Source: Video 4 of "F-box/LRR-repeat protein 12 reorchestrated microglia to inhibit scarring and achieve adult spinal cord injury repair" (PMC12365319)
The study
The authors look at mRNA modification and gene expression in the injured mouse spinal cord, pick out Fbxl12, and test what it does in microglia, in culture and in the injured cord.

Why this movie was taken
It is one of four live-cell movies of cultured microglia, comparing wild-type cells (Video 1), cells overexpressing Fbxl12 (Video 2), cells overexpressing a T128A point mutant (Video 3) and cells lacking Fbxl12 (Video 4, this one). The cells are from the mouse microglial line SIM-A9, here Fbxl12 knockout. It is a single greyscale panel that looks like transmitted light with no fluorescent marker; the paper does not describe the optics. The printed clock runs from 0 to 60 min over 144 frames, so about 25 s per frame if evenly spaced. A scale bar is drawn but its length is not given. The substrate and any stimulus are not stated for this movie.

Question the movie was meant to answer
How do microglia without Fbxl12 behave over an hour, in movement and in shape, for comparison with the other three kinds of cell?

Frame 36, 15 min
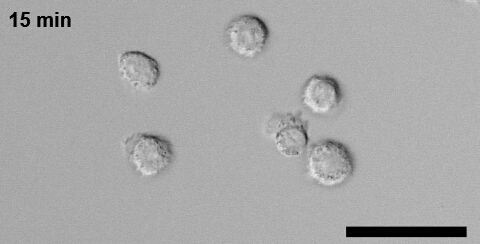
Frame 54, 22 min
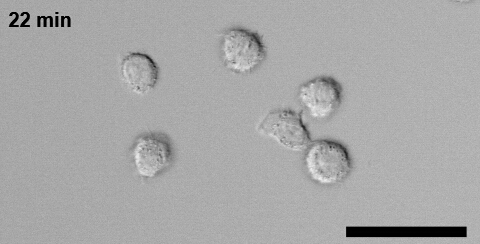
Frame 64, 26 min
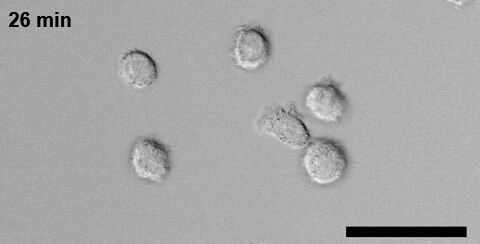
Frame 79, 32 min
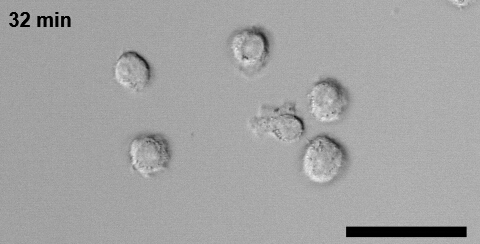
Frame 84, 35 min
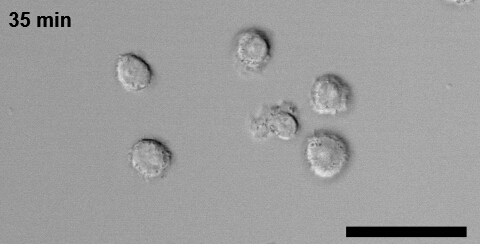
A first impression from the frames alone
The middle cell's body swings around its persistent sheet, turning the polarity axis by roughly a quarter turn without making a new front. Seen: at about 10 min the sheet sits above and slightly left of the round body. By 22-32 min it lies to the left, and by about 44 min it lies to the lower left, with the body above and to the right. The axis turns gradually in one sense, by roughly 90 degrees judged by eye, and recovers only partly later. The same granular sheet appears to persist throughout. The notes say the cell holds its polarity and do not describe this turn. Inference: the front may act as a pivot, with the body swinging round it as rear anchors (the lowest cell, then the threads) are released or formed. In that case the cell steers by its rear and its turn need not come from new protrusion. Alternatively, protrusion could migrate slowly along the sheet edge.

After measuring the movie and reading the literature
A crawling microglia's front gradually shifts around it
In one of six mouse microglial cells lacking Fbxl12 in this movie, the line from the round body to the thin front sheet turned by about a quarter turn in half an hour, at first mostly because the body rose beside the sheet and later also because the sheet pushed out to the lower left, and then it swung partly back.

First, the limits. This is one turn in one of six cells. Actin, adhesions and rear tension were not imaged, the automated comparison with other movies failed its positive control, and no cause or link to Fbxl12 can be shown.

A crawling microglial cell usually has a thin sheet in front and a round body behind. The first reader saw the line between them turn by about a quarter turn in the middle cell. It does: from about 111 degrees (sheet above) in frames 21-36, through 142 in frames 56-70, to about 206 (lower left) in frames 103-112, and back to about 168 at the end. Two axis measures agree on the trend, and drift and repeated frames are excluded. It is steepest in frames 83-93 and later reverses, so it is one leg of a swing.

The reader proposed that the body swings round a front that stays put. A test of ground gained and lost splits the turn in two. Up to frame 73 the body rises about 19 pixels and almost no ground is gained at the lower left, so this first 40 degrees fits body movement. Even then the sheet is advancing above and to the left. From frame 73 to 107 the cell gains lower-left ground in every interval, while sheet above the body is lost. By frame 107, 412 of the 736 sheet pixels of frame 74 lie under the body. New protrusion therefore accompanies the steepest part. One number cuts against this: the lower edge of the left part of the sheet was equally low at frame 25, so part of that gain regains an old level.

Release of a rear anchor does not match well in time. The axis had turned some 40 degrees before the distance to the lowest cell grew, and the steepest turn came after they had parted.

I favour ordinary crawling: body movement beside a continuous sheet, then a shift of the active edge along it. Whether the lost flank retracts or is overrun cannot be seen.

None of the three other movies shows the same swing by eye; cells in two of them moved their fronts by losing and regrowing sheets. The paper uses the movie for motility only; the supplementary images could not be shown. In rat microglia, direction changes followed a new lamella elsewhere (PMC3423073). What is left as new is a gradual shift along one sheet, seen once. Labelled actin and adhesions in many turning cells of both genotypes would settle it.

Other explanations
1. Body pivots on a fixed front as rear anchors let go, no new protrusion needed: about 0.15 for the whole turn. For: in frames 25-73 the body rises and the lower-left flank gains nothing; body rise is the larger vertical term overall. Against: the front is not fixed even then (left and upper-left ground gained); lower-left ground is gained in the steepest phase; moving only the body past the early sheet gives 312-324 deg, not 204-209. Timing: body to lowest cell stays near 42-44 px to frame 62 while the axis turns about 40 deg, and the steepest stretch follows visible separation by about frame 74. Rear-thread formation was not measured against the axis.
2. Old sheet lost and an independent one grown: about 0.1. For: upper part lost, lower-left part gained. Against: left lobe continuous, 5-frame overlap 0.72-0.88.
3. Measuring artefact: about 0.05. Two axis measures and four radii agree inside the window, and it is plain by eye.
4. Effect of losing Fbxl12: untested; one cell, no matched control.
5. Repulsion by neighbours: untested; the front lies away from the lowest cell, but the axis turns well past that bearing of 140-155 deg.

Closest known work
Nearest: PMC3423073 (passages opened). Live rat microglia move toward their lamella; within 30 min some changed direction, but only after extending a new lamella at a different location. Same: cell type, sheet leads, time scale. Differs: here the front shifts along one continuous sheet; mouse line without Fbxl12.
PMC5614560 (passages opened): lamellar pseudopods accompany turning of neutrophil-like cells and Arp2/3 block reduces turns. Differs: 3D collagen, actin probes.
PMC5705165 (passages opened): model of keratocyte turning from asymmetric myosin at the rear. Differs: steady rotation in a model; myosin not visible here.
PMC10553818 (abstract only): local feedback at the front helps neutrophil-like cells reorient. Differs: optogenetics.
Left as new: only the gradual shift along a continuous sheet in a microglial cell, seen once.

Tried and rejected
Automated axis tracking across all movies failed its positive control and is not used. My first reading, that the lower-left flank extends throughout, was rejected for frames 25-73 by the ground-gain test. A front fixed to the ground was rejected by a check. Drift, duplicates and brightness dips were rejected as causes. Raw masks clipped dim sheet in some frames, so masks were filtered over 5 frames and body radius varied; neighbour distances rest on interpolated hand marks. A search by title for a paper on steering by the cell rear did not return one.

